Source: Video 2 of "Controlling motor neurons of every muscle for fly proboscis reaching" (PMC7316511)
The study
The authors describe the muscles, joints and motor neurons of the adult Drosophila melanogaster proboscis (mouthparts), and activate or silence the motor neurons to test what each muscle does.

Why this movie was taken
It is part of the basic description of the proboscis and its joints, made with an ordinary light camera. A tethered fly is seen from the side (sagittal view, anterior up) while a sucrose droplet is presented to its legs, which carry taste receptors. The proboscis has two main segments, the rostrum (nearer the head) and the haustellum, with the lip-like labella at the tip. Magenta dots were added by the authors to mark the approximate locations of two proboscis joints; they are not a fluorescent marker. Genotype is not stated for this movie. Playback is 1/30 speed. The general methods give filming at 30 Hz, but no clock or scale bar is visible in the supplied frames; many file frames are repeats.

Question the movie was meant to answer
How, if at all, do the parts of the proboscis move when sucrose is presented to the legs, and where are the joints?

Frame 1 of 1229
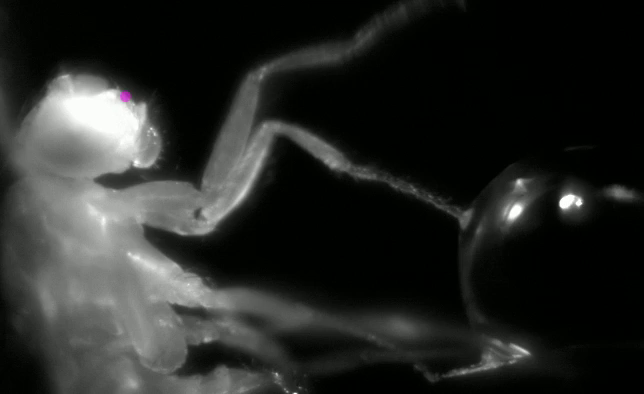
The proboscis of this tethered fly is a jointed feeding limb folded at rest against the head: the rostrum attaches to the head, the haustellum hinges on the rostrum, and the paired labella form the lips at the tip. In flies generally, sugar-sensing neurons in taste bristles on the tarsi carry the signal through the ventral nerve cord to the brain's subesophageal zone, where motor neurons drive the muscles of each segment. Sugar on a leg can therefore make a hungry fly reach with its mouthparts before they have touched food. The experiment asks whether leg contact triggers that reach here, and at which joints the proboscis turns.

At this moment the proboscis is still retracted. The bristled labella sit close against the front of the head, with the rostrum and haustellum folded behind them and not separately visible. Only one of the authors' joint dots shows, on the face above the mouthparts, probably marking where the rostrum hinges on the head; the second joint is presumably tucked away in the fold. A foreleg already reaches the droplet with its tarsal tip, so the taste stimulus has probably begun, but no motor response is visible yet. One still frame cannot show how long contact has lasted.

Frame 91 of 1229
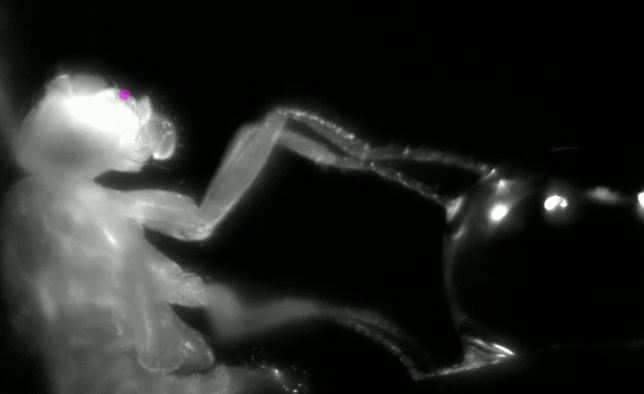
The fly has begun to reach. The labella stay tucked against the face at first, then begin to move off it one recorded image before the end of this interval, turning outward by about 6 degrees. In the last image they move farther and open the fold behind them, making a turn of nearly 20 degrees in all. The joint dot on the face and the head barely shift, so the mouthparts are moving relative to the head rather than being carried by a head movement. This fits the rostrum starting to swing out at its hinge, which in flies is driven by the rostrum protractor muscle (muscle 9). The haustellum is not yet clearly unfolded.

The second foreleg, raised off the droplet before, has swung down so that by the last image its tarsus also reaches the droplet surface. That probably brings more tarsal sugar neurons into contact. The first small labellar movement is already visible while this leg is still sweeping through the air, so its landing did not start the reach, although it could add to it. The first foreleg was already touching and may have started the reach after a sensorimotor delay; more posterior legs also stretch to the droplet's lower edge and are another possible source.

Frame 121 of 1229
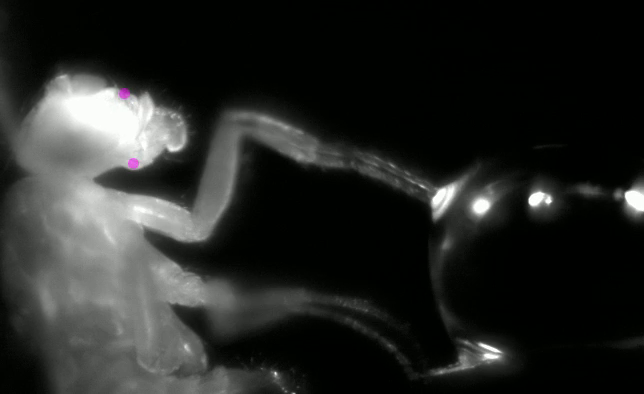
The reach continues: the labella have moved farther from the face and slightly anteriorly, while the joint dot on the face stays put, so the proboscis is still turning relative to the head. The second joint is now marked at the posterior edge of the mouthparts and is probably the rostrum-haustellum hinge. Its position shows how the limb folds: the rostrum runs posteriorly from the head hinge, and the haustellum doubles back, placing the labella near the face. The two segments still form a sharp bend, so most of the extension lies ahead. Continued rostrum protraction could carry the whole fold outward, but some haustellum opening cannot be excluded because that joint was unmarked before.

The forelegs flex more at the knee and the tarsi now overlap at the droplet's near edge, maintaining sugar contact. The droplet has also shifted toward the fly; the legs may be pulling it, or its holder may be pushing it and bending them.

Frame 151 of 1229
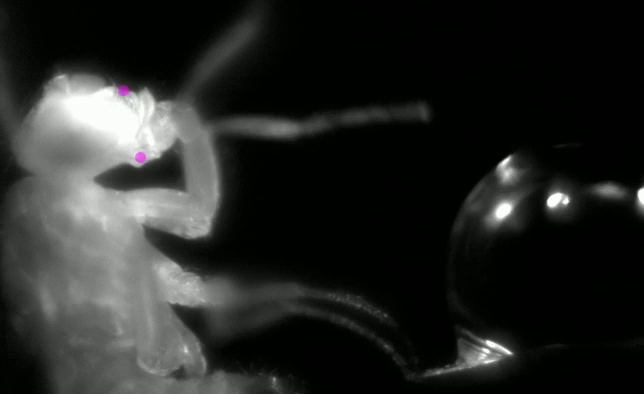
The fly keeps reaching even though both forelegs have left the sugar. The second joint has moved outward from the head while the head hinge stays almost in place and the spacing between them barely changes. The rostrum is therefore rotating as a rigid segment, by roughly 7 degrees, which strengthens the case for rostrum protraction, probably by muscle 9. A foreleg now crosses in front of the labella, so haustellum opening cannot be judged.

One foreleg ends in the air short of the droplet, and the other is raised and blurred. The droplet has rounded up and shifted away, as expected once the tarsi stop pulling its surface, though withdrawal of the droplet could also have helped break contact.

At least one more posterior leg, probably a midleg, still rests its tarsal tip on a bright wedge at the droplet's lower edge, a contact my last note missed. If that wedge is wet with sugar, its taste neurons may sustain the reach, or the motor command may simply outlast foreleg contact.

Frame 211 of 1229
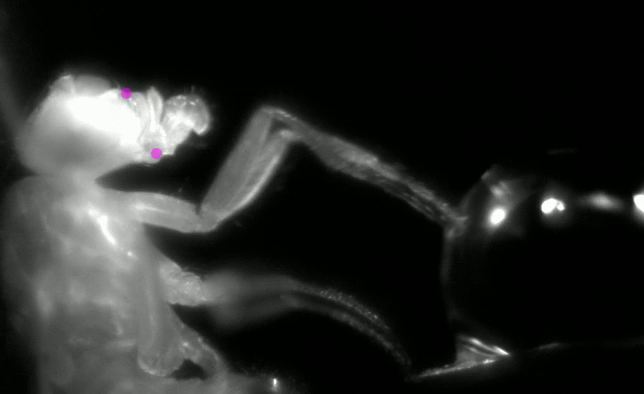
The fly continues to swing its rostrum out, and the haustellum is now probably starting to unfold. The second joint moves away from the head by similar amounts in each recorded image while its distance from the head hinge stays nearly constant, giving roughly 12 degrees more rostrum rotation and fitting sustained protraction.

With the foreleg clear of the mouthparts, the labella stand off the face. Had the haustellum been locked to the rostrum, this rotation would have tipped it back toward the anterior. It instead roughly keeps its orientation, so the angle at the second joint appears to widen slightly, by active extension or passive mechanical coupling. The fold remains acute.

Both forelegs reach forward, at first with their tarsi in the air anterior to the droplet, then swing down to touch it. The rostrum was already advancing before this contact, so renewed foreleg taste cannot have been needed for that step. The probable midleg still touches the wedge at the droplet's lower edge, leaving its taste input as a possible sustaining drive.

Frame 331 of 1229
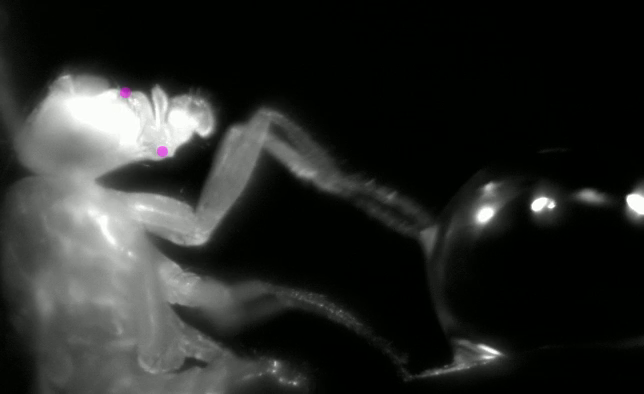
The fly holds its rostrum nearly still for most of this interval, then resumes the reach. The second joint barely moves until the last recorded image, when the rostrum turns about 5 degrees outward around a steady head hinge. The labella shift outward with it without tipping anteriorly, so the fold at the second joint probably opens slightly further. The finger-like projection between face and labella, probably a maxillary palp, is carried along, as expected for an appendage borne on the rostrum.

The pause begins with both foreleg tarsi on the droplet. One foreleg then lifts off, swings up past the mouthparts and sweeps back down, while the other foreleg stays on the sugar and the probable midleg keeps its place at the droplet's lower edge. The step outward comes as both foreleg tarsi are back on the droplet. The same double contact at the start of the pause brought no advance, however, and the rostrum advanced earlier with both forelegs off. Foreleg contact therefore does not set the pace of the reach from one moment to the next. A stepwise motor command fits at least as well, and a delayed effect of taste input is also possible.

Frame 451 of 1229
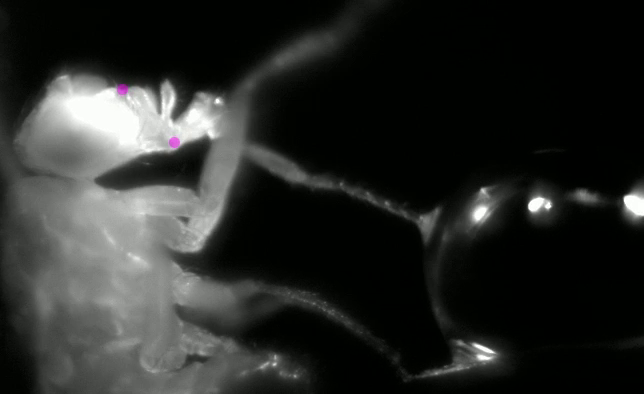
The fly now advances both proboscis segments together. The rostrum turns about 12 degrees farther outward around a nearly steady head hinge, beginning slowly, stepping fastest mid-interval and then continuing more gradually. In the second half the haustellum tips the other way by a similar amount, very roughly 15 degrees: the gap between the maxillary palp and labella widens, and the stalk from the second joint to the labella becomes visible. The fold has opened by about 25 degrees, from clearly acute to roughly a right angle, strengthening the case for unfolding at the second joint. That probably reflects haustellum extensor activity overlapping with muscle 9 drive, although passive coupling could contribute. A foreleg partly hides the labella, so their spreading cannot be judged.

That foreleg lifts early and waves beside the mouthparts, up, partway down and up again, while the other foreleg keeps touching sugar and the probable midleg stays at the droplet's lower edge. Simultaneous contact by both forelegs is therefore unnecessary for sustained advance, again favouring a persistent or stepwise motor command.

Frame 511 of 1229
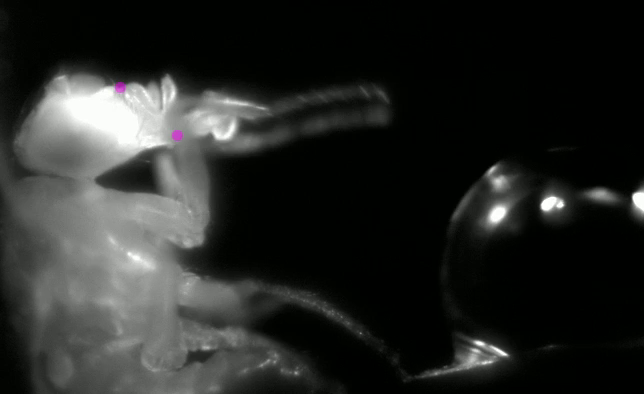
The fly now opens the haustellum strongly, and the forelegs lose the sugar as it does so. The haustellum first tips outward by roughly 7 to 9 degrees while the rostrum angle hardly changes. The rostrum then turns about 5 degrees farther, around half of it shared with a small anterior tilt of the head, while the haustellum tips outward by a few degrees more. The second joint thus opens in two similar steps, from roughly a right angle to clearly obtuse. Haustellum motion during the rostrum's pause favours its own extensor drive over a purely passive linkage to the rostrum, although elastic recoil or hemolymph pressure could help. The labella now point mostly outward, toward the droplet. Overlapping pointed structures near the tip, possibly a foreleg, prevent a judgment on whether the lips have spread.

The waving foreleg first swings down beside its partner; by the end both tarsi hang in the air short of the droplet, which has rounded up. The probable midleg still touches the droplet's lower edge. As before, extension proceeds without foreleg contact, fitting a persistent motor command or sustained midleg taste input.

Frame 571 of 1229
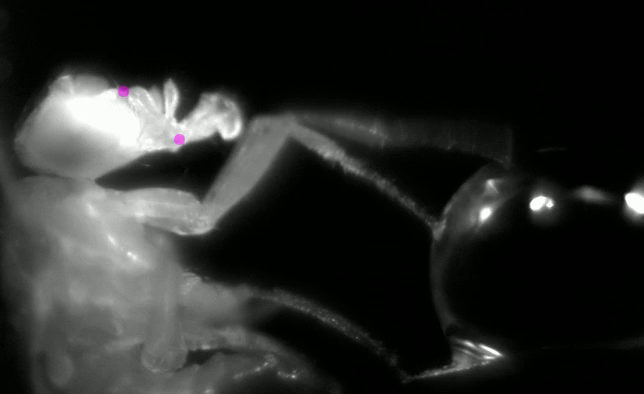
The fly pauses its reach with the proboscis only partly extended. The rostrum keeps its angle to the head to within a few degrees, so its protractor drive is probably holding against elastic and antagonist forces. The haustellum opens slightly more at first, then tips back toward the maxillary palp by roughly 10 degrees, leaving the second joint obtuse. Flexing the haustellum while the rostrum holds still fits separate control of the two joints, perhaps through brief easing of extensor drive or some flexor activity. Passive recoil is also possible.

The pointed structures near the tip have gone with the moving foreleg, supporting their identity as leg parts. The exposed labella form a broad cap facing outward, but this side view does not show whether the two lips have parted.

One foreleg regains the droplet while its partner is raised; by the end both tarsi appear to touch it, and the probable midleg keeps its place at the lower edge. Renewed foreleg taste thus brings no immediate advance, another sign that foreleg contact does not set each step.

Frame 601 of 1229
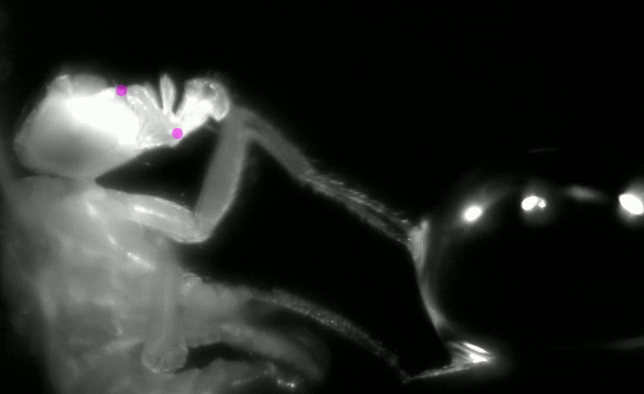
The fly partly refolds its haustellum while keeping the rostrum out. The stalk and labella tip anteriorly, toward the maxillary palp, by roughly 15 degrees, so the second joint closes from obtuse to near a right angle and the labella draw back from the droplet. The rostrum shows no retraction. It probably even turns outward by another 2 to 4 degrees, since the joint mark and the maxillary palp carried on the rostrum shift together. The two segments thus swing in ways that close the joint between them without pulling the rostrum in. This extends the backward tip seen in my last note and strengthens the case for separate control: protractor drive probably persists while haustellum extensor drive falls or flexor activity rises.

Passive recoil is still possible, and so is a push from outside, because the flexing forelegs bring their knees right up to the labella in this view.

Both forelegs now lie alongside each other with their tarsi on the droplet, drawing its surface into a peak, and the probable midleg keeps contact at the lower edge. The haustellum thus folds back despite sugar contact at both forelegs, so ongoing leg taste does not by itself hold it extended.

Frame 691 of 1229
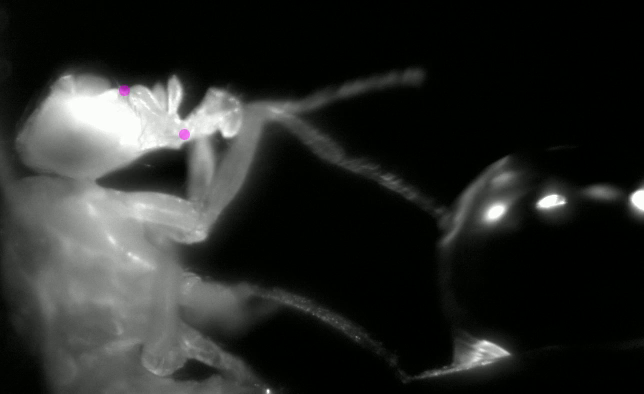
The fly reopens its haustellum while the rostrum holds nearly still. The stalk and labella swing back outward by roughly 15 to 20 degrees, a little under half of it early and the rest over the following images, and the second joint returns from near a right angle to obtuse. The rostrum gains at most a few degrees. The earlier refolding was therefore a brief reversal rather than the start of retraction. Extensor drive to the haustellum probably rose again, or flexor activity eased, while protractor drive persisted.

One foreleg lifts off the sugar, swings up past the mouthparts, then lowers but ends in the air. Its partner and the probable midleg stay in contact, so reopening needs no added foreleg taste. The haustellum begins to swing outward as the knees clear the labella, so release from leg pressure could have helped. It keeps opening even as a leg crosses in front of the labella and a knee later lies close to them, which modestly weakens the push explanation.

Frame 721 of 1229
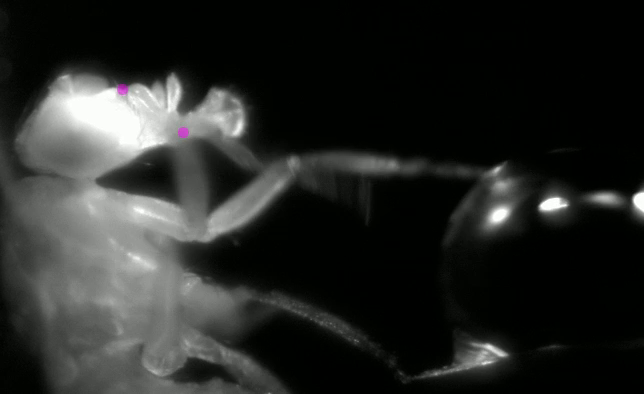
The fly holds the proboscis in its partly extended posture while the forelegs change position. The rostrum keeps its angle to the head: both joint marks drift together by a pixel or two, so there is no rotation at the head hinge. The haustellum tips outward by perhaps 5 degrees at most, leaving the second joint obtuse and the labella facing mainly toward the droplet. Muscle 9 and the haustellum extensors are probably still holding the limb out against elastic and antagonist forces, though stiffness could contribute to the hold.

One foreleg now touches the sugar with its tarsal tip. The other tarsus is no longer visible at its earlier contact, and faint streaks beneath the legs suggest it is moving fast. The probable midleg stays attached. Foreleg contact thus shifts without a clear step in the reach, again favouring a sustained command over leg-by-leg triggering. The labella's outer rim looks slightly broader, but this could be a small rotation, so lip spreading remains unproven.

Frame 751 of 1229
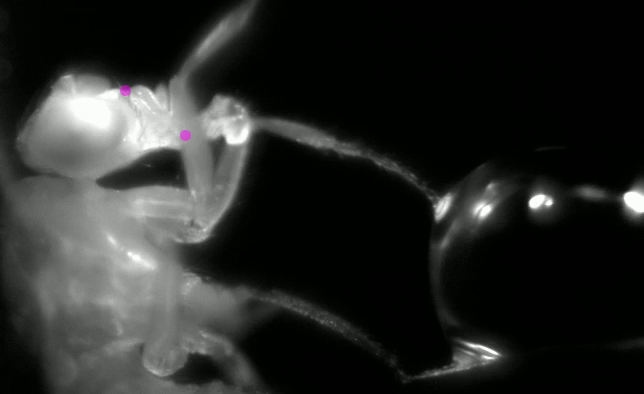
The fly keeps its proboscis partly extended, with little joint rotation, while a foreleg knee comes right up to the labella. The rostrum turns by no more than a couple of degrees, and much of the joint marks' small drift is shared with the head. The labella shift slightly outward and posteriorly relative to the second joint, fitting perhaps 5 degrees more haustellum opening, although the raised foreleg hides the stalk. The posterior edge of the labella now bulges as a bright lobe beside the knee; a lip could be moving or being pressed by the leg, so spreading is still unproven.

One foreleg has lifted across the maxillary palp. Its partner flexes with its tarsus on sugar, and the droplet bulges closer to the fly. The probable midleg stays attached. Knee proximity accompanied refolding earlier, but here the haustellum holds its opening, further weakening the push explanation and favouring a change in motor drive, though contact force is not visible.

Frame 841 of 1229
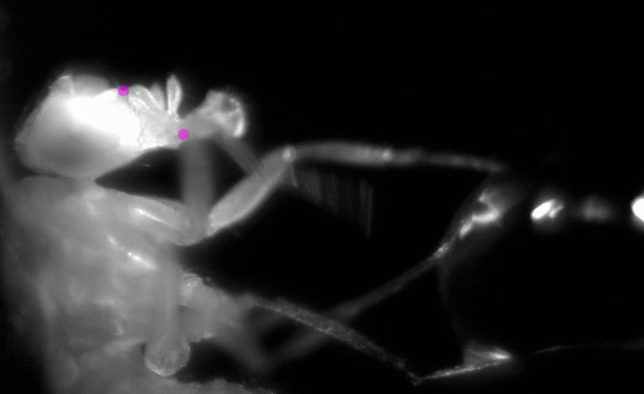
The fly holds its proboscis partly extended while its legs keep changing their grip on the sugar. Both joint marks keep their positions, so the rostrum does not rotate. The haustellum tips back anteriorly by roughly 6 to 8 degrees, undoing its last small opening, but stays obtuse to the rostrum. Protractor drive is probably sustained and extensor drive may ease slightly, although joint stiffness could help hold the posture and the departing knee could also have changed the load on the labella.

Both forelegs lose the droplet early, and it rounds up. One foreleg then regains it while the other sweeps back down. By the end, one tarsus reaches the near edge and its partner is probably moving fast. A second posterior leg, probably the other midleg, swings forward and touches the droplet's front surface, while the first stays at the lower edge. The posture survives both the loss of foreleg contact and the added contact, again fitting a persistent command, with the first midleg's constant contact a possible support.

The bright posterior lobe of the labella is still there once the knee clears it, so leg pressure did not simply create it. It is less distinct later, as a leg crosses nearby, and lip spreading remains unproven.

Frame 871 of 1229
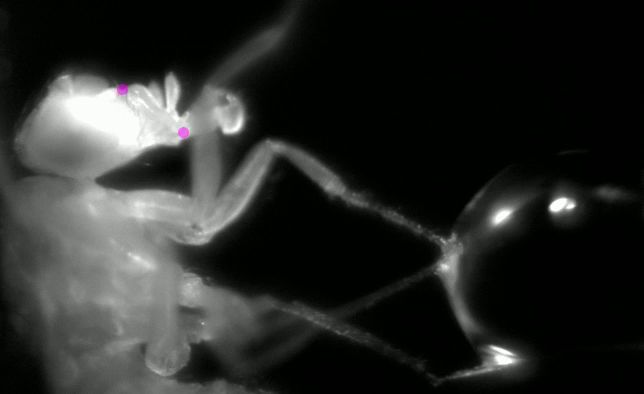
The fly keeps its proboscis partly extended, and neither joint moves clearly. The rostrum's angle to the head changes by about a degree at most, with both joint marks drifting slightly together. The visible part of the labella nearly keeps its position relative to the second joint, so the haustellum probably stays obtuse, although a raised foreleg now crosses its stalk. Protractor and extensor drive is probably still balancing elastic and antagonist forces, with joint stiffness a possible contributor.

One foreleg flexes at the knee and plants its tarsus on the droplet's near surface, beside the contact of the second midleg, which crosses in front of the first. Its partner has swung up past the mouthparts into the air, and the first midleg stays at the droplet's lower edge. Up to three legs can therefore taste sugar, yet the reach does not advance, so contact by more legs does not translate directly into more extension. The droplet has begun to draw away, with the tarsi still pulling its surface toward the fly. The labella's outer rim remains a bright, rounded lobe, but this view still cannot show whether the lips have parted.

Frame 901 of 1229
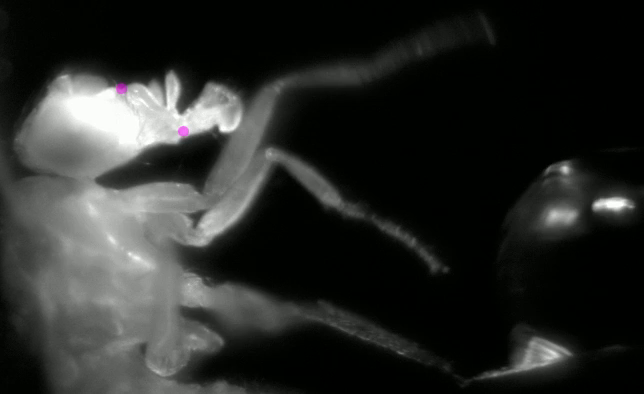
The fly keeps its proboscis partly extended as the droplet is drawn away and most of its legs lose the sugar. The rostrum does not rotate, since both joint marks shift together by about a pixel. With the foreleg clear of the stalk, the haustellum is confirmed to be still obtuse to the rostrum; its labella are at most a few degrees farther anterior, too little to call refolding.

One foreleg stretches forward with its tarsus in the air, its partner stops short of the sugar, and the second midleg has left the droplet's front surface to lie alongside the first. The droplet and the bright wedge at its lower edge have both moved well away from the fly, probably because the holder is being withdrawn. The first midleg straightens after them, with its tarsal tip still at the point of the wedge, so it appears to be gripping or stuck there. The loss of foreleg contact and of the second midleg's contact with the front surface therefore does not collapse the posture. Sustained protractor and extensor drive, taste through the remaining midleg contact, joint stiffness or a lag before retraction could each explain the hold. The labella's rounded posterior lobe persists with no leg pressing it, but lip spreading remains unproven.

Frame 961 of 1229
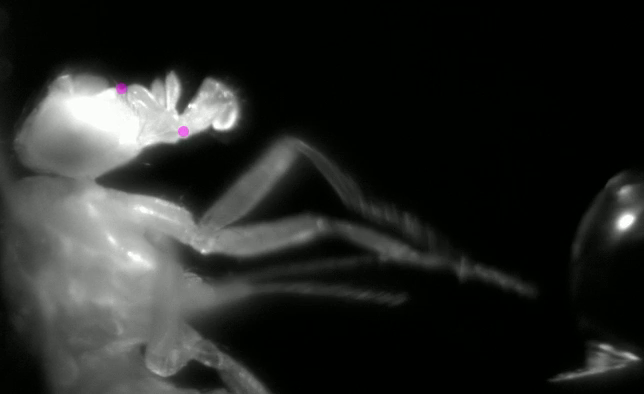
The fly keeps its rostrum extended although by the end no visible leg reaches the sugar. Both joint marks stay in place, so the head hinge does not turn. The haustellum is nearly unchanged at first, then tips by roughly 4 degrees anteriorly toward the maxillary palp, adding to the slight earlier drift. Its extensor drive may be starting to ease while muscle 9 still holds the rostrum out. This is too small to call retraction, and passive settling is possible.

The droplet moves steadily away, probably withdrawn by its holder. A midleg is first stretched straight after it, its tarsal tip still at the point of the bright wedge, and then lets go; by the end both midlegs stop well short. The forelegs swing down and stretch after the droplet without reaching it. With visible taste contact gone, the posture probably reflects a motor command that outlasts its trigger, or joint stiffness, although contact outside the view cannot be excluded.

The bright wedge moves off with the droplet and keeps its pointed shape with no leg attached. It therefore belongs to the droplet or its holder rather than being drawn out by the leg, so the midleg's earlier contact is clear but its wetting by sugar is not.

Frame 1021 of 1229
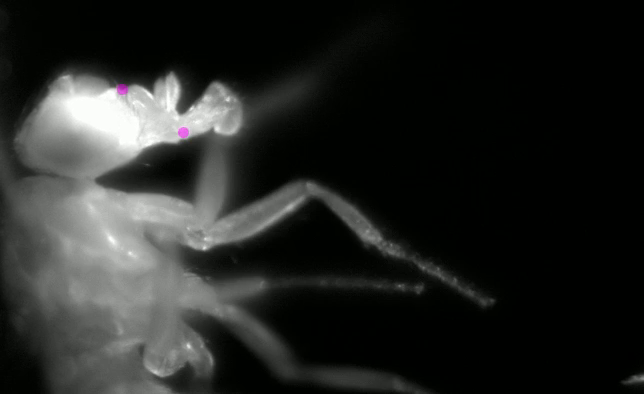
The fly keeps its proboscis partly extended after the sugar has gone, and the haustellum reopens slightly instead of folding away. The rostrum does not rotate: both joint marks shift together by about a pixel. The labella stay put at first, then move outward and posteriorly in the last recorded image, opening the haustellum by roughly 5 degrees. This cancels the recent anterior tip, so my suggestion that extensor drive was starting to ease toward retraction is weakened. Extensor drive may have risen slightly, but a raised foreleg moves outward beside the labella at the same time and could be nudging them.

The droplet has left the view, and no visible leg touches it. One foreleg lifts past the mouthparts while its partner swings down, then forward again into empty air, as if searching. The hold probably reflects a persistent motor command or joint stiffness; sugar residue wetting the tarsal bristles could also still stimulate taste neurons, though none can be identified here.

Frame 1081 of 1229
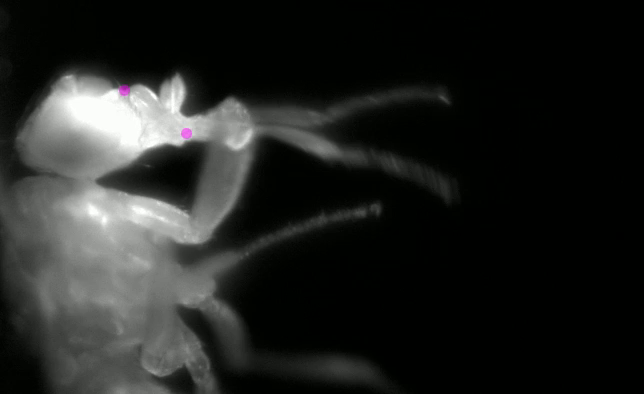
The fly extends its haustellum further with no sugar in view, so this is a new outward movement rather than a passive hold. The labella swing outward and posteriorly about the second joint by roughly 15 degrees, in two similar steps, bringing the haustellum closer to line with the rostrum. The rostrum does not turn: both joint marks shift together with the head. This again shows the second joint moving on its own, probably because haustellum extensor drive rises while muscle 9 holds the rostrum out. It also argues against stiffness alone explaining the posture since the sugar left.

Leg force remains a rival explanation. One raised foreleg lies beside the labella throughout, and by the end the other has lifted its knee to them too. Both tarsi stretch outward into empty air and a midleg swings anteriorly, fitting continued searching. A persistent feeding drive or sugar residue on the tarsi could sustain the reach. Lip spreading remains unproven.

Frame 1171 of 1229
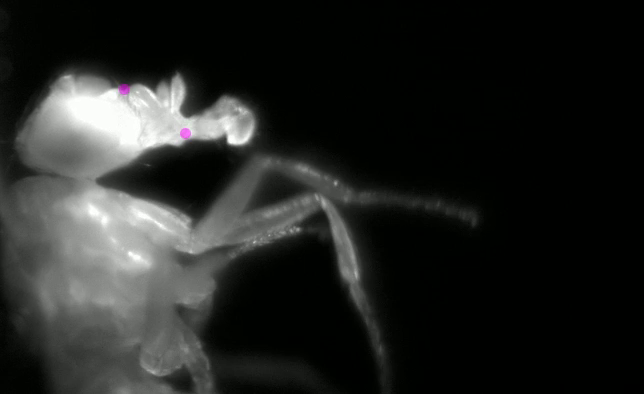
The fly keeps its haustellum well extended, at an open angle of very roughly 135 to 140 degrees to the rostrum, after both forelegs move away from it. First one knee and then the other drops posteriorly, leaving the labella clear of the legs. Yet the haustellum does not spring back by more than a few degrees, and both joint marks show no clear rotation of the rostrum. Leg pressure is therefore not needed to hold this posture, which weakens the leg-force explanation in my last note, although a push could have helped open the joint. Sustained protractor and extensor drive probably holds the limb out, with joint stiffness still possible.

One foreleg sweeps its tibia and tarsus rapidly posteriorly while the other stays stretched into empty air, and the midlegs also flex and swing. The fly thus keeps moving its legs, perhaps searching, with its mouthparts extended and no sugar in view. The unobstructed labella show a notch beneath the stalk and a rounded posterior lobe, but this side view still cannot show whether the paired lips have spread.

